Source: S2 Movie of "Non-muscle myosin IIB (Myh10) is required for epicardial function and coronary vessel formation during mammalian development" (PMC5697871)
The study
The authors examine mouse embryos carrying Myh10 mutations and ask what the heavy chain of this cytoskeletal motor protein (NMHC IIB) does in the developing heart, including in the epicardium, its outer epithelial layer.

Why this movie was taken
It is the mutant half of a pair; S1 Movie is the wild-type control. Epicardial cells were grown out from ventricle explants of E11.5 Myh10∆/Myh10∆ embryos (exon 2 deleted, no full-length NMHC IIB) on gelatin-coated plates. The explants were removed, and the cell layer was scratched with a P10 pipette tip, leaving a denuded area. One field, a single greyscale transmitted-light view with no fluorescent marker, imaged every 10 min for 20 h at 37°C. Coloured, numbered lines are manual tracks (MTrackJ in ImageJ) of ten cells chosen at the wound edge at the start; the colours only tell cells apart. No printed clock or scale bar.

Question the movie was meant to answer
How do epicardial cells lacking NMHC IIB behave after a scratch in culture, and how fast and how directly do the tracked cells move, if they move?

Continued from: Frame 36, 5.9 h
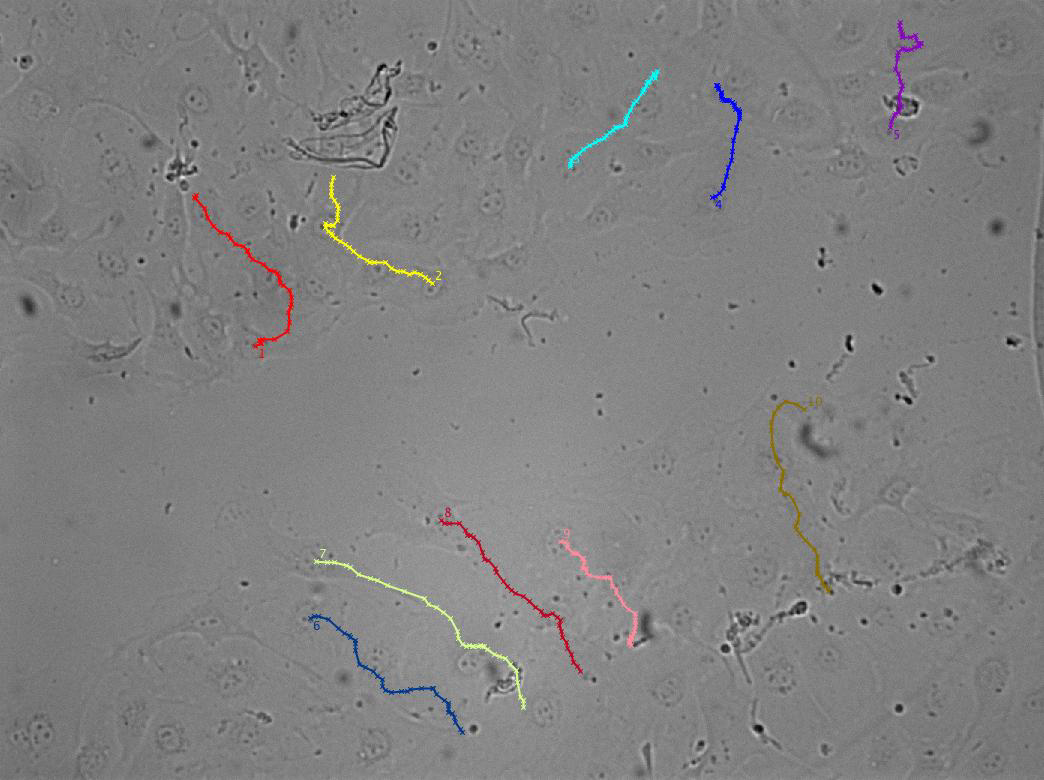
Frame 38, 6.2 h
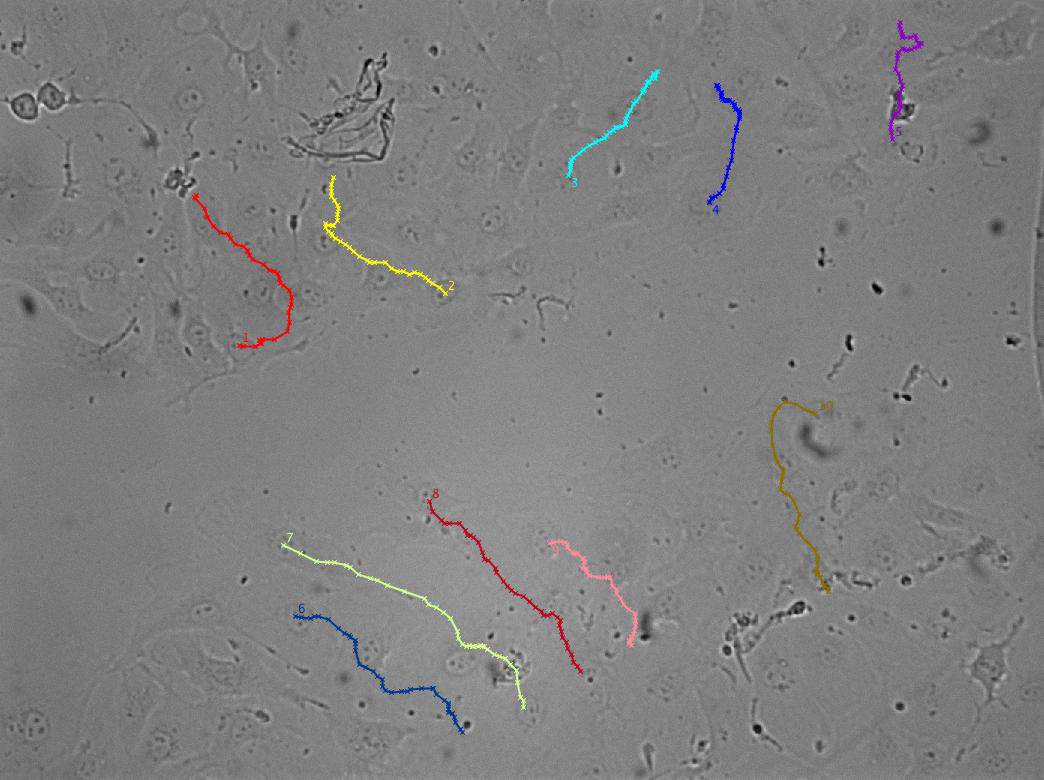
Two behaviours run side by side here: steady crawling at the margins and sudden rounding of single cells. Far behind cell 1, a flat cell at 5.9 h pulls into a star at 6.1 h, then becomes two refractile round bodies, one still trailing a long process, at 6.2 h. Division is the best reading, with cleavage probably IIA-driven, although chromosomes aren't resolved and lobing isn't formally excluded. The speed is no argument against it: in the wild-type control movie, too, a flat epicardial cell draws in and becomes two daughters within 20–30 min. Rounding in these thin cells seems confined to the last part of mitosis.

Cells far behind cell 5 and on the opposite sheet beyond cell 10 also draw in to angular shapes with thin processes; their fate is open.

The front beside cell 1 loses its smooth lamella and becomes a narrow, tapered process, suggesting local retraction as cell 1 moves along the edge. Cells 7 and 8 turn more toward the gap, cell 3 resumes in that direction and cell 2 advances obliquely, while cells 6, 9 and 10 still move mostly sideways.

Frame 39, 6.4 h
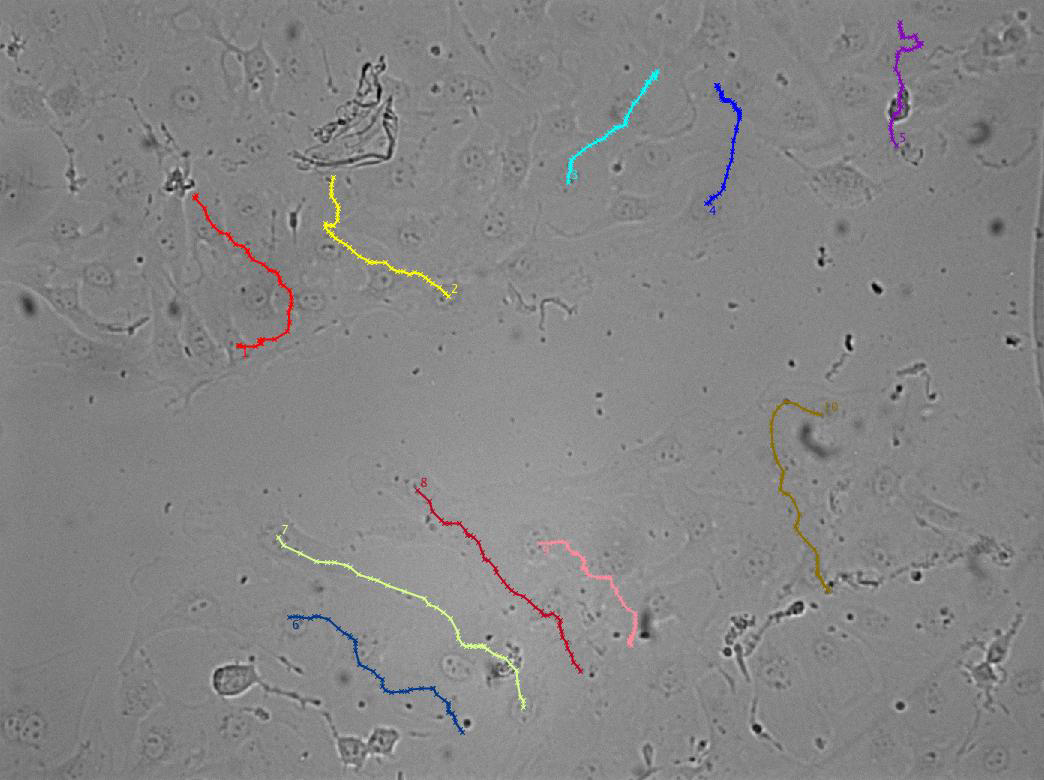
Behind the leading cells, individual cells keep rounding and dividing. Well behind cell 6, a broad, granular flat cell pulls within this single interval into a compact, refractile oval with a long beaded tail, a trail still tethered to its old adhesions. Farther back, another flat cell, coarsely granular at 6.2 h, becomes two angular bodies joined side by side, most likely daughters. Beyond cell 10, the star-shaped cell now consists of two bodies meeting at a narrow junction, so it too is probably cleaving.

The pair far behind cell 1 is at the next stage: both bodies flatten separately, as earlier pairs did, which is what daughter cells do when cortical tension falls after cytokinesis. Strong cortical contraction and cleavage therefore persist without full-length IIB, probably through IIA, although chromosomes aren't resolved.

Crawling continues independently. Cell 8 advances most, obliquely into the gap, and cell 7 turns toward it; cells 6, 9 and 10 still move mainly sideways, and cell 1 creeps along its margin.

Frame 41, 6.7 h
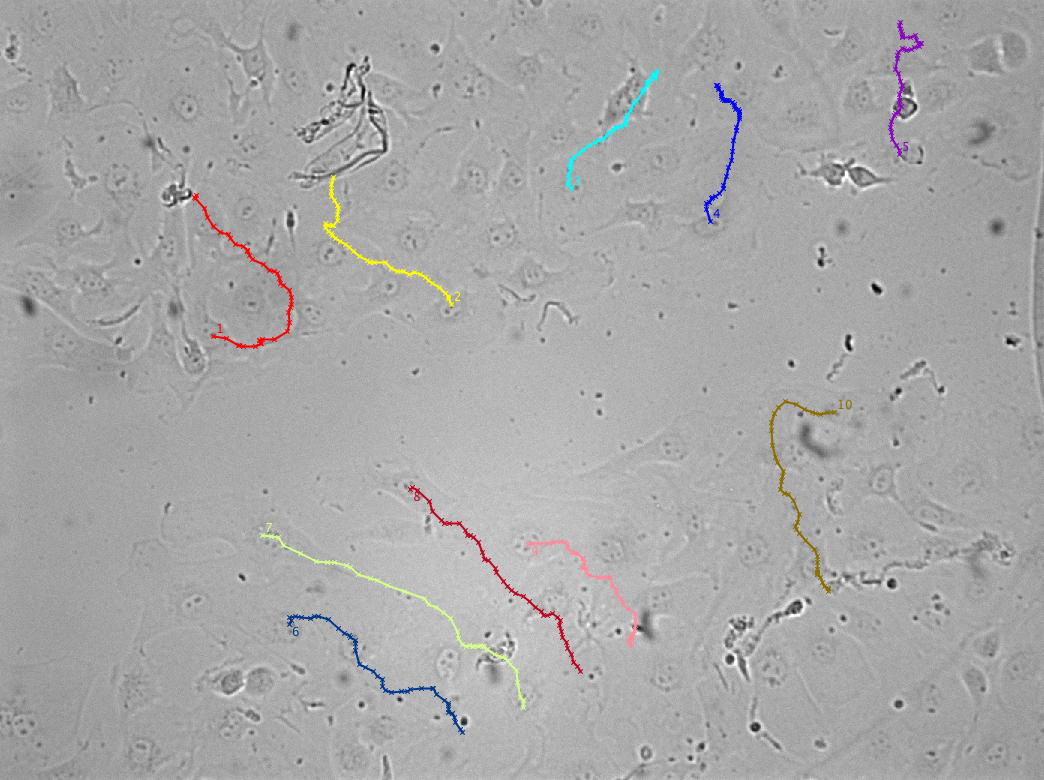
Several cells contract, cleave and respread as pairs, so division is now the best reading of most of the abrupt rounding here. The tailed oval cell behind cell 6 becomes two round bodies side by side at 6.6 h, and both flatten by 6.7 h. The cell far behind cell 5 follows the same course, and the two bodies beyond cell 10 draw apart into separate cells. Between cells 4 and 5, a flat cell draws in to a refractile spindle at 6.6 h, then becomes two joined bodies, each with a tapered process. Cleavage can therefore proceed without full-length IIB, probably driven by IIA, though separated chromosomes aren't resolved. Behind cell 3, another cell is just contracting.

Crawling is slow and mostly sideways. Cell 1 turns slightly back toward its sheet, cells 7, 9 and 10 run along their margins, and cell 6 slips back a little. Only cell 4 takes a clear step into the gap.

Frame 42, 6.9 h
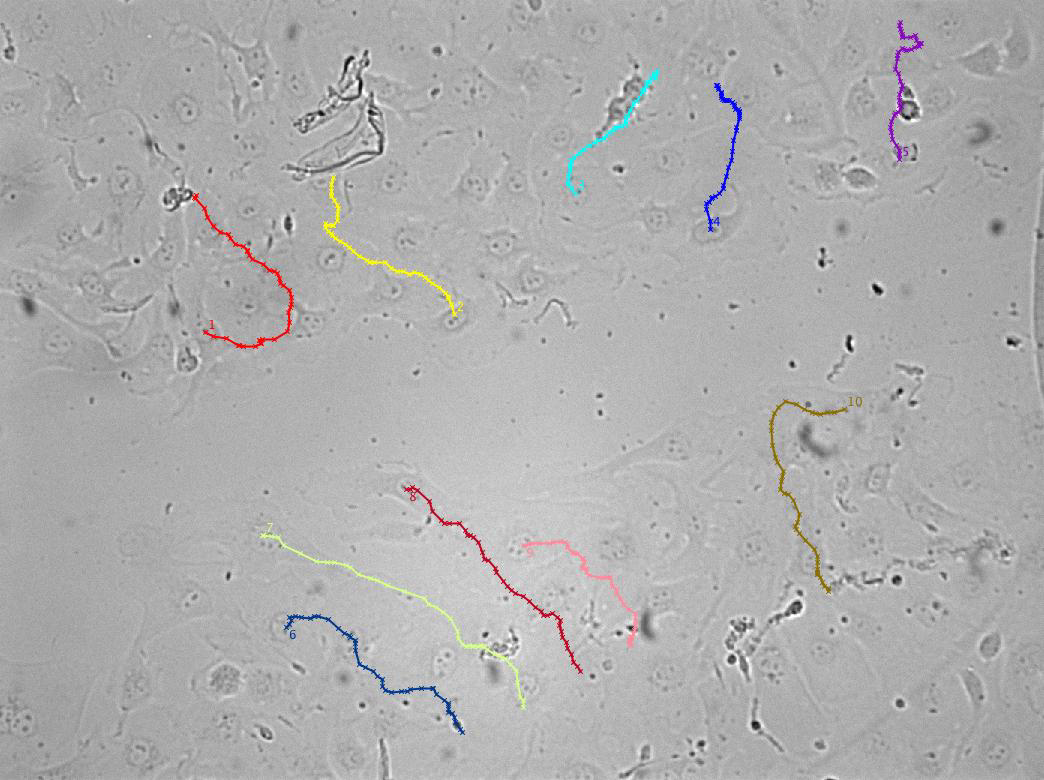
Rounded cells are returning to the substrate while another reaches a two-bodied stage. The two joined bodies between cells 4 and 5 lose their tapered processes: one flattens until it is almost lost in the sheet, while the other becomes a low, refractile lens. The pair far behind cell 5 also spreads further as separate bodies. Behind cell 3, the cell that was just contracting at 6.7 h now appears as two refractile bodies in line, so it too may be dividing, though no furrow or daughter nuclei are clear. Falling cortical tension and re-formed adhesions probably drive the respreading, without full-length IIB.

The elongated cell that cell 1 is approaching shortens into a compact body, which could be rear retraction or early rounding. Crawling remains slow. Cells 2, 3 and 4 take small steps into the gap, whereas cells 1, 6, 8, 9 and 10 move mainly along their margins and cell 7 stalls.

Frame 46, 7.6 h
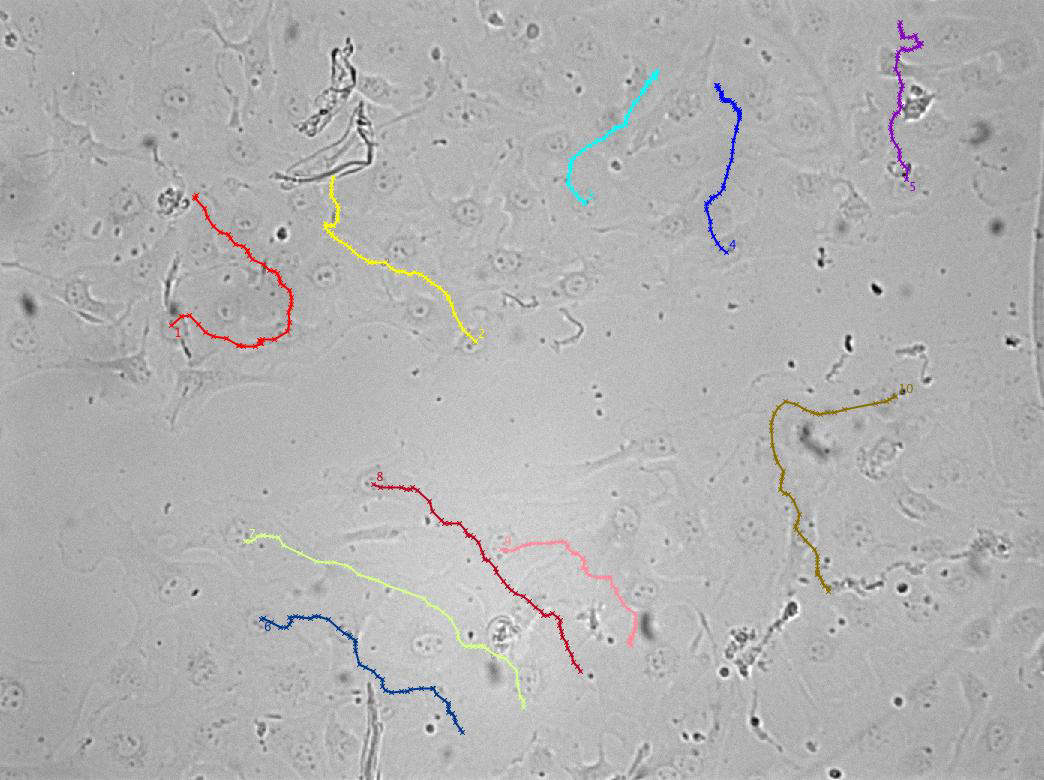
The cell that cell 1 was approaching spreads again as a single body, so its shortening at 6.9 h was a reversible contraction, not the start of division. By 7.2 h it is flat, with a nucleus and nucleoli visible and no cleavage. By 7.4 to 7.6 h it has a tapered process toward the gap and a broad, thin lamella along the front beside cell 1. Falling cortical tension, actin assembly and new adhesions probably drive this, without full-length IIB. A neighbour can thus supply protrusion where cell 1 has turned away; cell 1 itself curves on along the margin, then hooks slightly back toward the gap.

The two bodies behind cell 3 stand apart at 7.1 h and are flattening by 7.2–7.4 h, as daughters do when they respread. Behind cell 10, granular debris gathers against a cell whose nucleus and nucleoli stay visible, so that cell is not rounding up. A narrow spindle appears between cells 7 and 8.

Cells 2, 4 and 5 advance into the gap, cell 3 more slowly. Cell 10 runs farthest, but along its margin, as do cells 6, 8 and 9 and, with a slight drift back, cell 7. Advance therefore remains unequal between the two margins.

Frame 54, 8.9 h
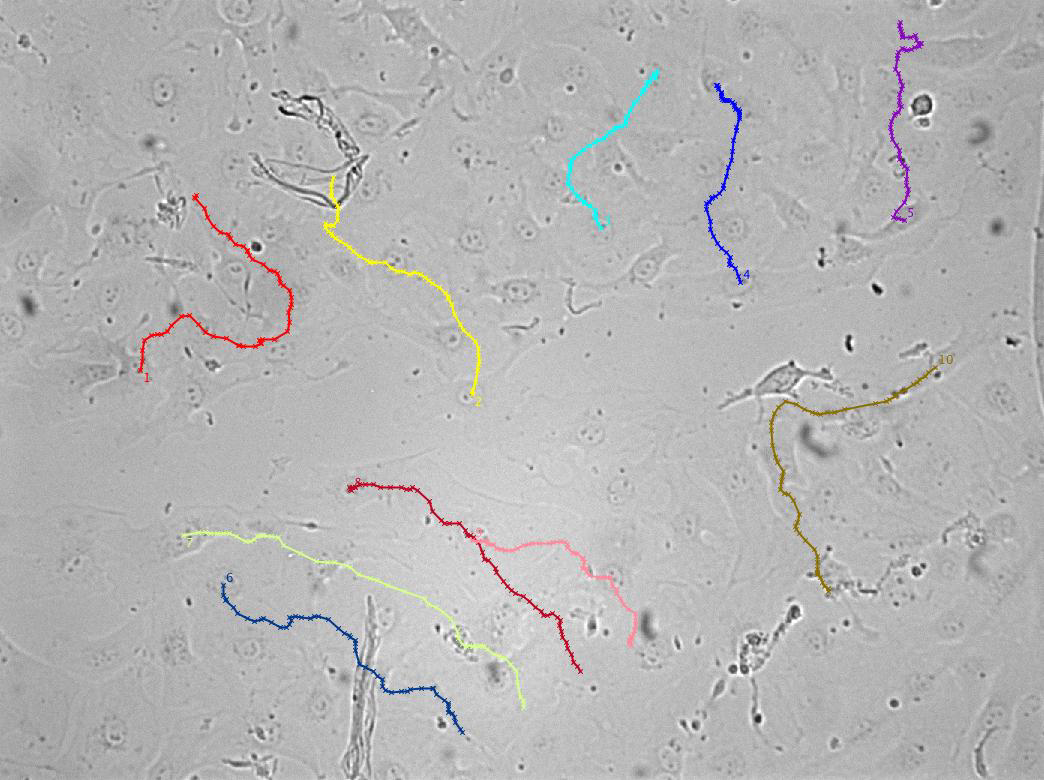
A cell between the tracks of cells 1 and 2 divides, one of the clearest sequences so far. It is flat at 7.7 h, rounded with retraction tails by 8.1 h and two bodies at 8.2 h; both flatten by 8.4 h and are nearly lost in the sheet by 8.7 h. Cortical contraction and a probably IIA-driven furrow would explain this without full-length IIB, although chromosomes aren't resolved. The compact cell beside cell 5 instead stays shrunken and becomes a smooth sphere without cleaving, so it may be poorly attached or dying. In front of cell 10's earlier path, a flat cell abruptly contracts into a refractile, branched body by 8.9 h; its fate is open.

Migration turns more toward closure. Cell 1 ends its long detour and heads into the gap, as cells 2, 4 and 5 do, with cell 3 slower. Cell 6 turns obliquely inward, cells 7 and 9 still move mostly sideways, and cell 8 nearly stalls. Cell 2's advance narrows the gap facing cell 8. Lost direction is again recoverable.

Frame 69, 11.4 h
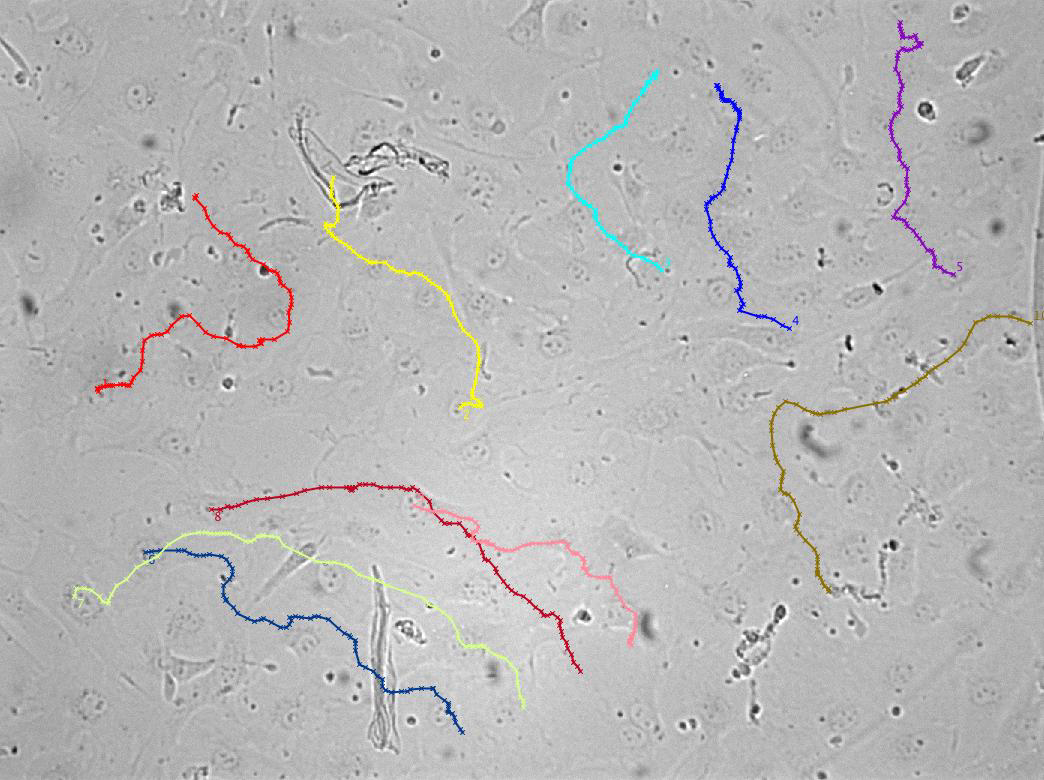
The opposing sheets are meeting as the wound closes, and forward advance gives way to sideways movement. Nuclei now occupy much of the former gap between cells 2 and 8, although thin edges make complete contact hard to confirm. Cell 2 stalls and hooks sideways, and cell 4 turns sharply along the closing front after about 10.1 h. Contact inhibition of locomotion, in which contact suppresses protrusion, could explain both. Closure is therefore largely achieved here without full-length IIB.

Cells 8, 6 and 9 travel the same way along their margin, cell 8 farthest, while cell 7 curves back into its own sheet. Cells 3 and 5 advance obliquely; cell 1 nearly stalls and cell 10 reaches the field edge.

Divisions continue as the gap closes. The branched body near cell 10's path becomes two round bodies at 9.1 h, and both are flat by 9.4 h. A branched cell on cell 9's old path is paired at 10.6 h, a cell beside cell 7's path cleaves at 10.9 h while still tethered by a long tail, and two rounded bodies near cell 2's starting point at 11.1 h have flattened by 11.4 h. IIA probably powers these furrows.

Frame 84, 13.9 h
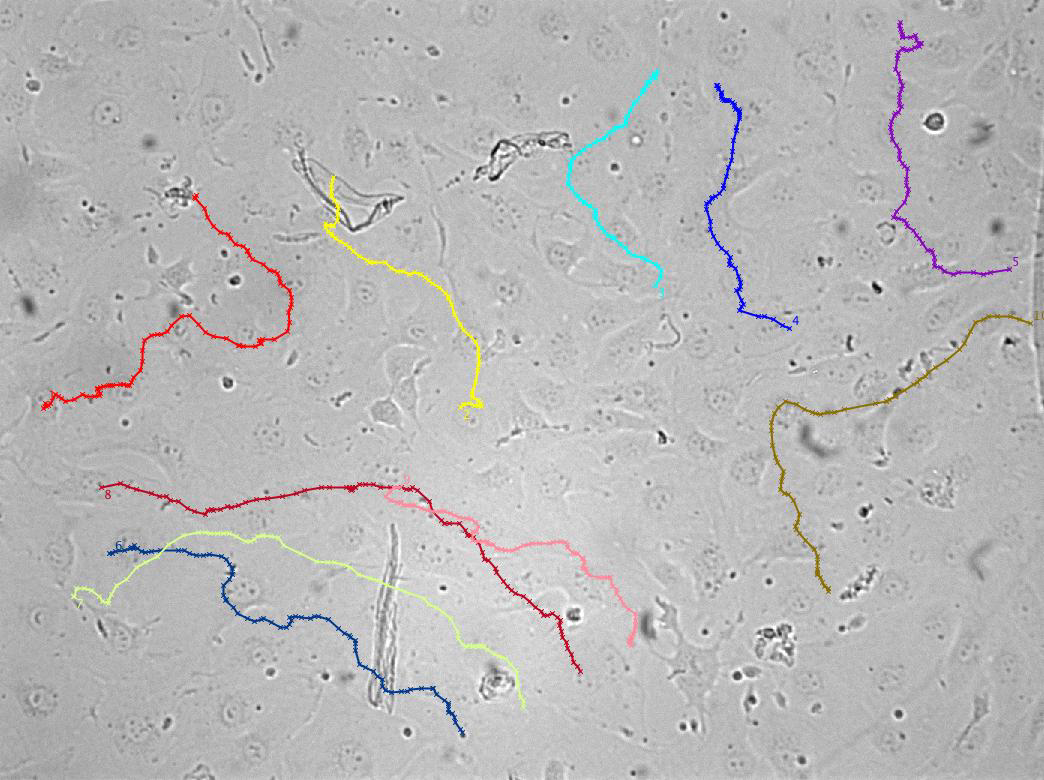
The wound is now essentially closed, and the sheet has shifted from filling space to rearranging and dividing within a near-continuous layer. Nuclei fill the former gap between cells 2 and 8 with no denuded strip left, so closure doesn't need full-length IIB, whatever its effect on speed or directness.

Some movement persists. Cell 8 travels farthest along the former margin; cells 1, 6 and 9 drift the same way more slowly, and cell 5 moves oppositely. Cell 3 bends more directly across the former gap, then its track stops. The tracks of cells 2, 4 and 7 do not lengthen, meaning either arrest on contact or the end of tracking. At the end of cell 7's track the cell rounds at 11.9 h and is two bodies at 12.1 h, so there division, not only contact, can interrupt migration.

Division continues in the healed zone as well. Beyond cell 2, a cell rounded on beaded retraction fibres at 11.8 h has cleaved by 11.9 h and flattened by 12.6 h; just behind it, a spiny cell at 12.4 h is two bodies at 12.6 h. On cell 2's other side, a joined pair at 13.4 h is respreading as two angular cells by 13.9 h. IIA probably drives these furrows. A star-shaped cell near cell 9's start has contracted; its fate is open.

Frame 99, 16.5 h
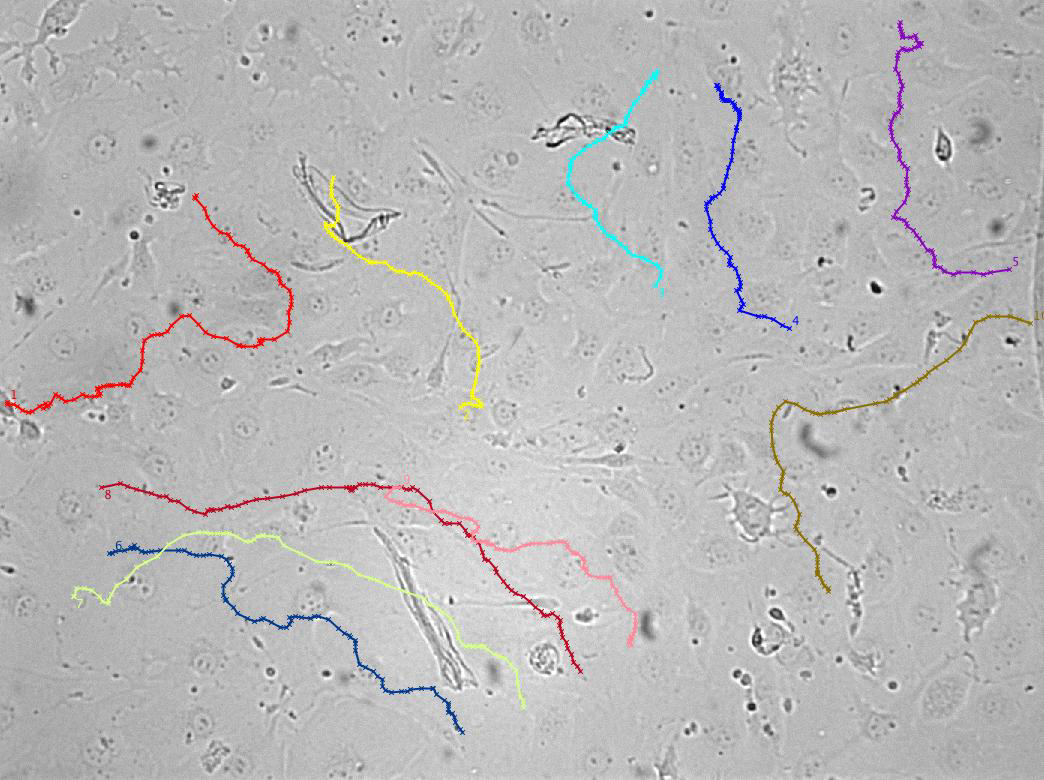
The closed sheet keeps dividing, with cells rounding, cleaving and respreading throughout a layer that shows no reopened gap. Near cell 9's start, the star-shaped cell draws in to a spiny, compact body at 14.1 h and is two bodies side by side at 14.3 h, flattening soon after. Beyond it, another spiny cell has split by 14.3 h into two bodies that are round and apart at 14.5 h and almost lost in the layer by 15.6 h, and a neighbour goes from star to pair between 14.6 and 14.8 h. Beside cell 10's path, a pair at 16.1 h is flat by 16.5 h, and a nearby cell has drawn into a spiny star held by retraction fibres. These dividing cells now lie far from the wound edge as well as in the healed zone. IIA probably supplies the contraction, and re-formed adhesions restore spreading.

A narrow spindle has appeared in the healed zone, which could be crowding or a mesenchymal-like shape. The sphere beside cell 5 elongates into a small, tapered body without flattening, so it is probably loosely attached or dying. Only cell 1's track lengthens, reaching the field edge near 15 h; the other nine had already stopped, at different times between about 10 and 14 h, so their ends aren't evidence of arrest.

